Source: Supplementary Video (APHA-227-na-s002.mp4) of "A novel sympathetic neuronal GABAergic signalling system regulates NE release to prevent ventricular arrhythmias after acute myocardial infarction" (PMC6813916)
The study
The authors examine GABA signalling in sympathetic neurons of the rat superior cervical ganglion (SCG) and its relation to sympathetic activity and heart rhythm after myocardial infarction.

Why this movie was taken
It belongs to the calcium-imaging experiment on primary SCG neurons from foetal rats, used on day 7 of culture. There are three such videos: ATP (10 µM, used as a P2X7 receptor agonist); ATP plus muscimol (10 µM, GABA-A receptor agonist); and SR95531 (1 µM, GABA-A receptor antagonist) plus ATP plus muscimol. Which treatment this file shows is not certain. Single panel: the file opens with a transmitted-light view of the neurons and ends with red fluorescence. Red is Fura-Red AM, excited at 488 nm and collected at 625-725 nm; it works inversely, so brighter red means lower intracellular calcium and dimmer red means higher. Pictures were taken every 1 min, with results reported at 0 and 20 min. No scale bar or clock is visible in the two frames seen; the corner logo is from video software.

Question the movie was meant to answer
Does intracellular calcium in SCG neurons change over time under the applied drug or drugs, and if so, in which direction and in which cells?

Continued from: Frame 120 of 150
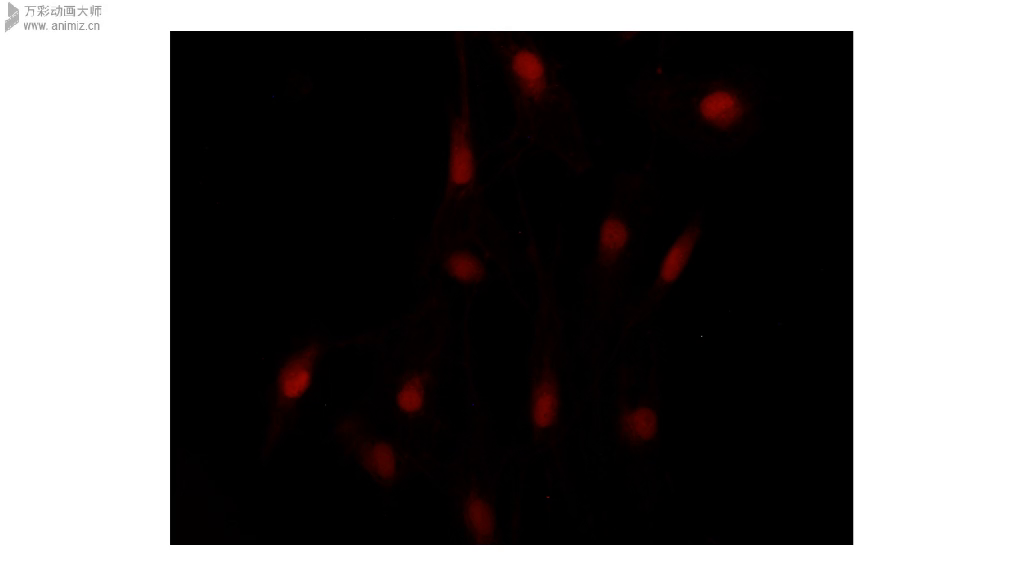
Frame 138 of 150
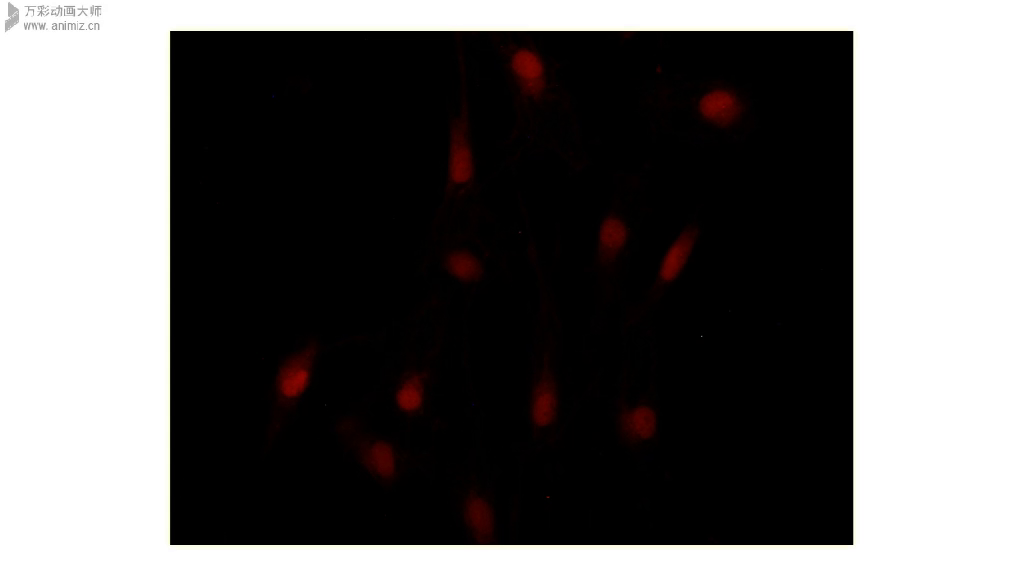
The neurons remain without a culture-wide calcium response, but they do not all drift alike. The spindle cell and both paired somata lose at most about a tenth, while the large soma ringed by fine neurites and the tapered upper soma lose about a fifth, mostly in one step midway. Calcium entry and clearance probably stay near balance, with slow bleaching or dye leak adding to the loss. If drug is present, its late effect is at most a small calcium rise, which this signal cannot separate from dye loss.

The outlying soma on the sparse side falls by nearly a quarter at that same step, stays low for about four pictures, then regains most of its signal. A calcium rise lasting a few minutes and then cleared could do this. But the ringed and tapered somata dip at the same picture without recovering, and the outlier's nucleus-like centre softens and resharpens along with its signal, so a focus change that suits some cells more than others is at least as likely.

The fine processes below the tapered and oval somata fade towards background. Since the cell bodies stay intact, this gives no evidence of retraction, and calcium in the processes can no longer be read.

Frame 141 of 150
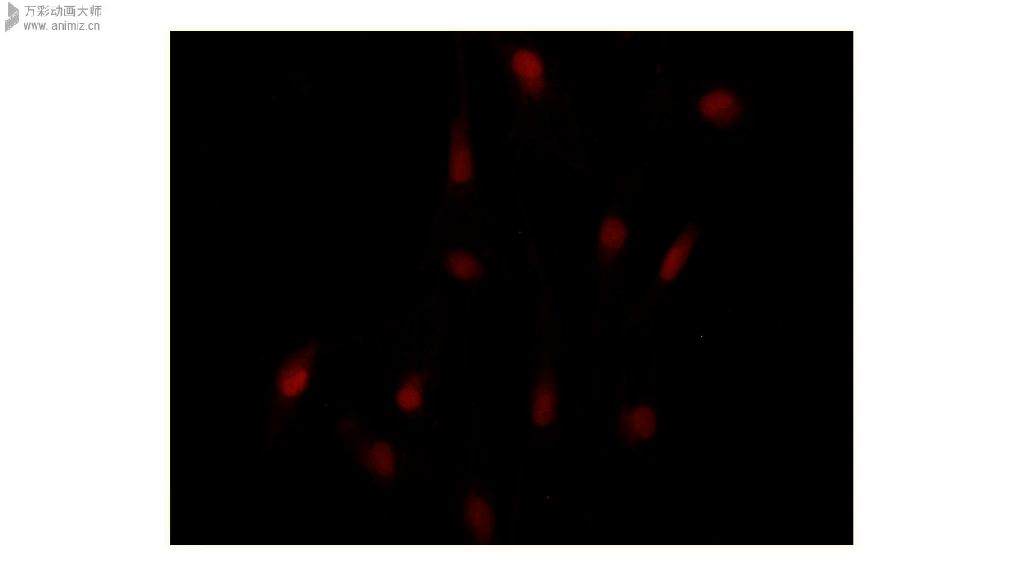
The neurons end without a late calcium wave: most somata, including the spindle cell, keep their Fura-Red signal to within about 5%, and none brightens, moves, swells or loses its dye. The large soma ringed by fine neurites, the tapered soma and the soma at the lower end of the central bundle dim by about 10-15%. This could be a small calcium rise in those cells or slight defocus, and one picture cannot tell which. Calcium entry and clearance probably remain near balance elsewhere, and no cell returns toward its bright starting signal; somata now hold about a third to just under half of it.

That lack of full recovery has two readings. Calcium may have settled above its starting level, as would happen if a weak drug-driven entry persisted and the pumps only matched it. Or calcium may be back near rest in cells that now hold less working dye. Fura-Red at a single excitation cannot separate these, and so far no washout or calcium ionophore step has been recognisable to show how far the remaining dye can still respond. The early shared drop remains the best candidate for a calcium rise.

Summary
Sympathetic neurons from the foetal rat SCG set their calcium by balancing entry, through channels such as ATP-gated P2X receptors and voltage-gated calcium channels, against pumps, exchangers and stores. GABA-A chloride channels can shunt or promote that excitation. The two companion recordings are captioned with muscimol or SR95531 before ATP, so this uncaptioned one is probably ATP alone. Frame 1 shows an intact network in transmitted light. By frame 6 the cells have retained Fura-Red and glow strongly. At frame 12 most somata lose about half their signal in one picture interval, while the probably dead clump brightens, consistent with a calcium rise shared by the living cells. Between frames 18 and 29 cells differ: four regain signal while others dim, then nearly all dim together. At frame 40 almost every soma brightens in one step as focus moves into the somata, so calcium recovery is uncertain. From frames 50 to 141 signal mostly drifts down, unevenly, with no further shared wave. The dish shifts near frames 99 and 102 without a lasting response. Cells keep their shape and dye throughout. Each picture is held for about five frames early and three late, so apparent speed is misleading. There are 34 fluorescence pictures; if none was left out at one per minute, frame 12 is about 1 min, frame 102 about 20 min and frame 141 about 33 min after the first. After that the last picture is held.

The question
Partly. Somatic calcium probably rises early: Fura-Red falls by about half in most somata, including the spindle cell, between frames 6 and 12, while the phase-bright rounded (oval) soma, already dimmer, falls least, by about 30%. The dead clump and background do not fall, which argues against lamp or exposure change, though focus may contribute. The companion recordings show no such step before ATP; the SR95531 cells lose about a fifth over a dozen or so pictures before any ATP, so the slow late decline here could be bleaching or dye leak as easily as a small calcium rise. Frames 18 to 50 suggest partial, staggered recovery, but focus changes weaken this. The movie shows neither drug timing nor a label, and has no vehicle control or recognisable calibration. It fits an ATP response but cannot prove one, and cannot identify P2X7: rat P2X2 is half-activated near 9 µM ATP (PMC7237442), whereas P2X7 has unusually low affinity (PMC10814008). Comparing only the first and last images would mix calcium with dye loss.

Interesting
The oval centres outshine the cytoplasm, clearly in frames 96 and 141. They are probably nuclei, where Fura-Red may accumulate or calcium may differ. I am fairly confident of their identity but not of the cause. A nuclear stain, confocal sections and ionophore calibration would test this.

The spindle cell dims early and partly recovers alongside the neurons. If it is glial, ATP signalling may not be confined to neurons. Its cell type and response are both uncertain. Staining for neuronal and glial markers after imaging, with a ratiometric dye and P2X2 or P2X7 blockers, would help.

The small soma of the lower pair holds its signal late (frames 102 to 141), while the large soma ringed by neurites loses about 40%. This could reflect different calcium clearance or dye retention; confidence is low because focus varies. The outlying soma's dip and return (frames 126 to 138) has the same ambiguity. Refocusing at each time point, faster imaging, blocking pumps or sodium-calcium exchange, and adding a calcium-insensitive reference dye would separate these.

